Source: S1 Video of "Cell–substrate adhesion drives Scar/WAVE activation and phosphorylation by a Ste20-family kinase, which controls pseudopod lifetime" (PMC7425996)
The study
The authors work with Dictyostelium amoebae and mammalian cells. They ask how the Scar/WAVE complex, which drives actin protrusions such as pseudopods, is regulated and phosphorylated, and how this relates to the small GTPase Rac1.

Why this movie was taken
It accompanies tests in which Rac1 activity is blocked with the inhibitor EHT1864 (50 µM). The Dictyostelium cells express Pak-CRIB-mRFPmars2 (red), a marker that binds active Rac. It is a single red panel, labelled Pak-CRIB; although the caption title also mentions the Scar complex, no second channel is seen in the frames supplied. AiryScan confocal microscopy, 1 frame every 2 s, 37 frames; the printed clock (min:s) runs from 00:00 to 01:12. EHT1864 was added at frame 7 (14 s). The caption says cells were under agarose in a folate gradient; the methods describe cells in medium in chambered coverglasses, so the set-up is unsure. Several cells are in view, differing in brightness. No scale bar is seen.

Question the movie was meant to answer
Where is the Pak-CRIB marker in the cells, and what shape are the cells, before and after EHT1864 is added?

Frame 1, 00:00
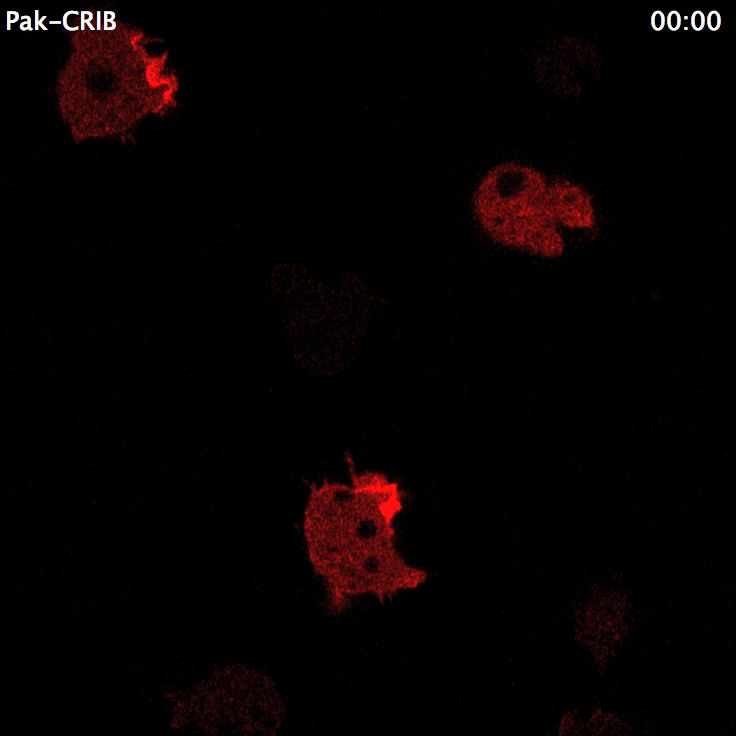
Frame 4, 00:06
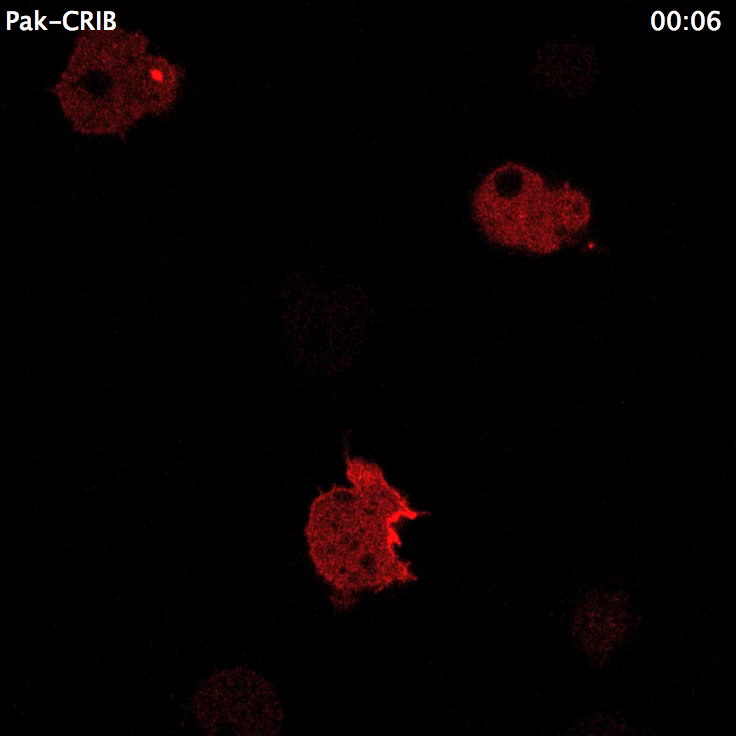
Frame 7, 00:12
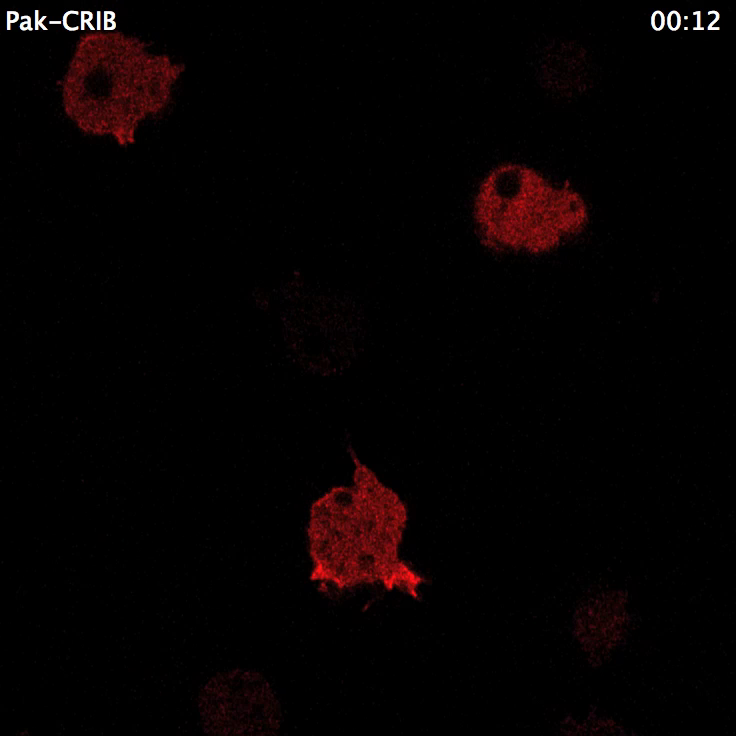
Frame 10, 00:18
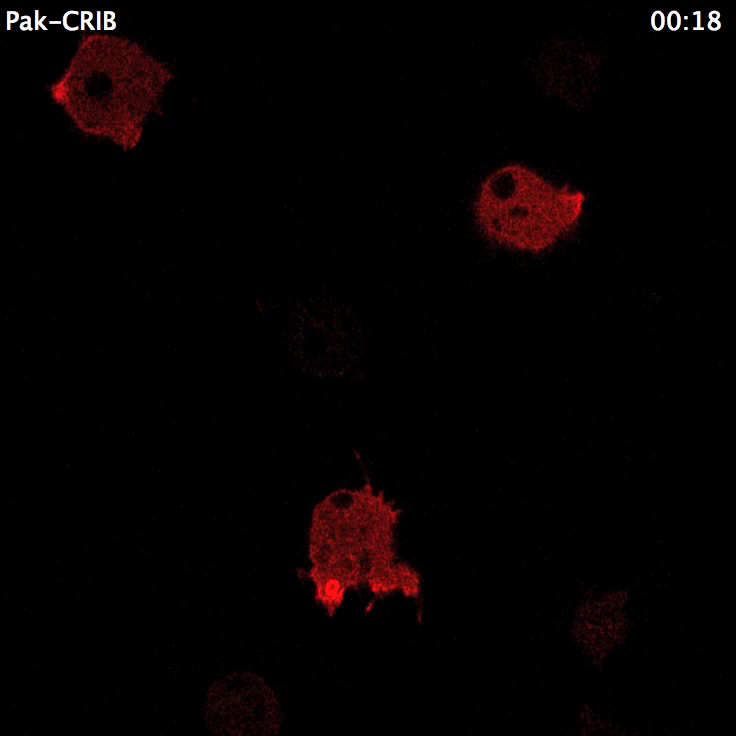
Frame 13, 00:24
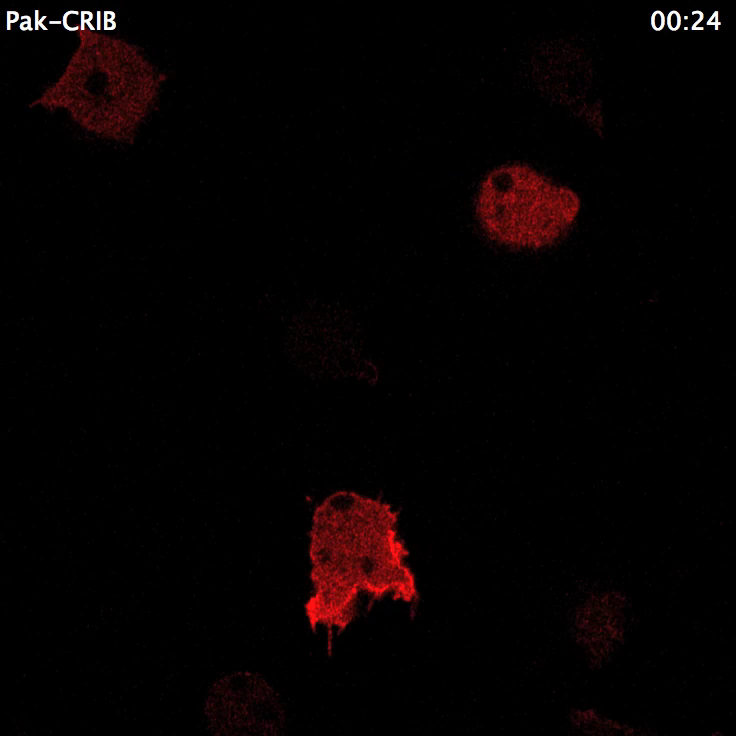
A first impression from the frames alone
Active Rac may circulate around the cell edge in one rotational sense, with a return time of about 25-30 s. Seen: in the ruffled cell, successive Pak-CRIB patches sit on the right edge (00:00-00:06), the lower edge (00:10-00:14), the left corner (00:16-00:20), the right edge again (00:28-00:30) and the lower edge again (00:34). That is clockwise as displayed, with about one and a quarter turns. In the close-up cell, the first sequence also runs clockwise: upper-right corner (00:00-00:04), right hollow (00:06-00:08), lower-right corner (00:10-00:12), lower-left lobe (00:14-00:22). The notes describe patches moving to new or opposite sites but not this order. Known: excitable Ras/Rac/actin networks can make travelling and rotating cortical waves in Dictyostelium. Inference: a travelling excitation with a refractory wake could set where the next patch forms, so site choice would not be random. Against it: from 00:24 the close-up cell's patch climbs the flank in the opposite sense, the top of the ruffled cell is close to the image edge and label, and only two cells contribute.

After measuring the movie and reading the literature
Active Rac hops clockwise in one amoeba
In one of three bright amoebae, sites of active Rac lit up in clockwise order for just over one turn, but each patch stayed where it formed and nothing was seen travelling between them; tests disagree on whether the order beats chance.

What the claim needs and lacks comes first. A circulating wave needs a front moving between sites: looked for and not found. A shared sense of rotation needs several cells: it is seen in 1 of 3 bright cells. An undisturbed second turn was not filmed. Surfaces above and below the focal plane could not be tested.

What is seen is an orderly sequence in one amoeba. In the upper-left cell, active Rac lights the right edge, bottom, left, upper-left, right and bottom again. All five steps are clockwise, 68-117 degrees each. But each patch stays within about 15 degrees of where it began, bottom and left coexist, and the cortex between them brightens with or after the left patch. These are separate ruffles, not one travelling patch.

Is the order more than chance? The tests disagree. Simulated random hopping scores as high in 7-21% of runs. Re-placing the cell's own patches at random gives p=0.005-0.09 for the raw index, but 0.08-0.40 when compared with the same patches put back in order. The evenness of the five steps is unusual (p=0.0001-0.013), a test I chose after seeing them. A rotation of 26-30 s a turn fits this cell better than no rotation, as the reader proposed. One cell and one turn cannot settle it. I lean slightly to chance.

The centre cell swings clockwise for 14 s, then holds one lobe while another patch spreads the opposite way; over frames 1-18 its best-fitting rotation is zero. The third bright cell makes one weak patch.

Timing weakens the claim further. EHT1864 is stated at frame 7, so only one of the five hops begins before it. At frames 13-14 and 16-17 the field jumps, and a different section of the cell appears. The right edge lights again just then. Whether drug or handling caused it is untested.

The paper's other movies show no such rotation in six tested cells; one mutant drifts slowly, at about 120 s a turn. They are under agarose, so this is weak evidence.

The paper uses this movie only to show Pak-CRIB leaving the edge. Rotation of Dictyostelium shape is published, with a 2.5-3.5 min period. What is left is one cell whose active-Rac patches followed a similar order faster. Longer undrugged volume movies of many cells would tell.

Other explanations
1. One-way hopping to the next recovered stretch of cortex (refractory or site-avoiding system): ~25%. For: 5 of 5 steps of 68-117 deg one way in one cell. Against: the centre cell keeps its lobe and reverses on the flank; no repeat; mixed tests. No measurement of recovery was made: mechanism untested.

2. Continuous travelling Rac wave in the focal plane: ~5%. For: Ras/PIP3 waves run round latrunculin/caffeine-treated cells (PMC6432713). Against: no front. A link across the top or bottom surface is untestable in one plane.

3. Handling or drug shapes the sequence: ~15% as the main cause of the order, and ~30% as a contributor to frames 14-18. For: EHT1864 is stated at frame 7, so 4 of 5 hops follow it; frames 1-7 alone give index 0.4 and zero rotation (too short to decide). The field jumps by up to ~24-28 px at frames 13-14 and ~14 px at 16-17, unevenly between cells, and from frame 15 another section is seen, with a second dark hole. The right-edge return falls on frames 14-15.

4. Detection or display artefact: <3%; patches are visible by eye and robust to settings.

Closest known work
PMC2581918 (Maeda 2008, passages read), the nearest: vegetative and starved Dictyostelium show elongation, rotation and oscillation of shape; rotation is sideways propagation of pseudopodia, found by angle-time autocorrelation. Same: order round the edge. Differs: 2.5-3.5 min period, shape and F-actin. Left as new: the same kind of order in an active-Rac reporter, with ~20-28 s return, in one cell.

PMC2668753 (Bosgraaf and Van Haastert 2009, passages read): splits alternate right/left about 3:1; de novo pseudopodia go in nearly random directions without right/left bias. Differs: predicts no one-way order.

PMC6432713 (opened): moving peripheral Ras/PIP3 waves under latrunculin and caffeine; not Rac.

PMC3305346 (opened): curvature waves along alternating sides. PMC7877599 (opened): ~20 s memory favouring the previous site, opposite to avoidance. PMC5154761 (abstract only): active Ras, Rac and PIP3 patches in macropinocytic cups.

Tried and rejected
- Front between patches: not seen.
- Clockwise drift of patches in the upper-left cell: not seen.
- Shared handedness: centre cell clockwise early, zero rotation over frames 1-18; its index falls to near 0 from frame 5 or with mean edge intensity.
- Repeat in S2/S5/S11: none. S11 WT is dim and S5 S8D partly cropped.
- My first null (equal patches) was not the whole story: a second null gave smaller p values, and a matched version larger ones again. I report all three.
- Not possible here: whole-volume imaging, longer undrugged movies of unconfined cells, marker of recovery.
- Angle from the centroid is coarse in elongated cells.

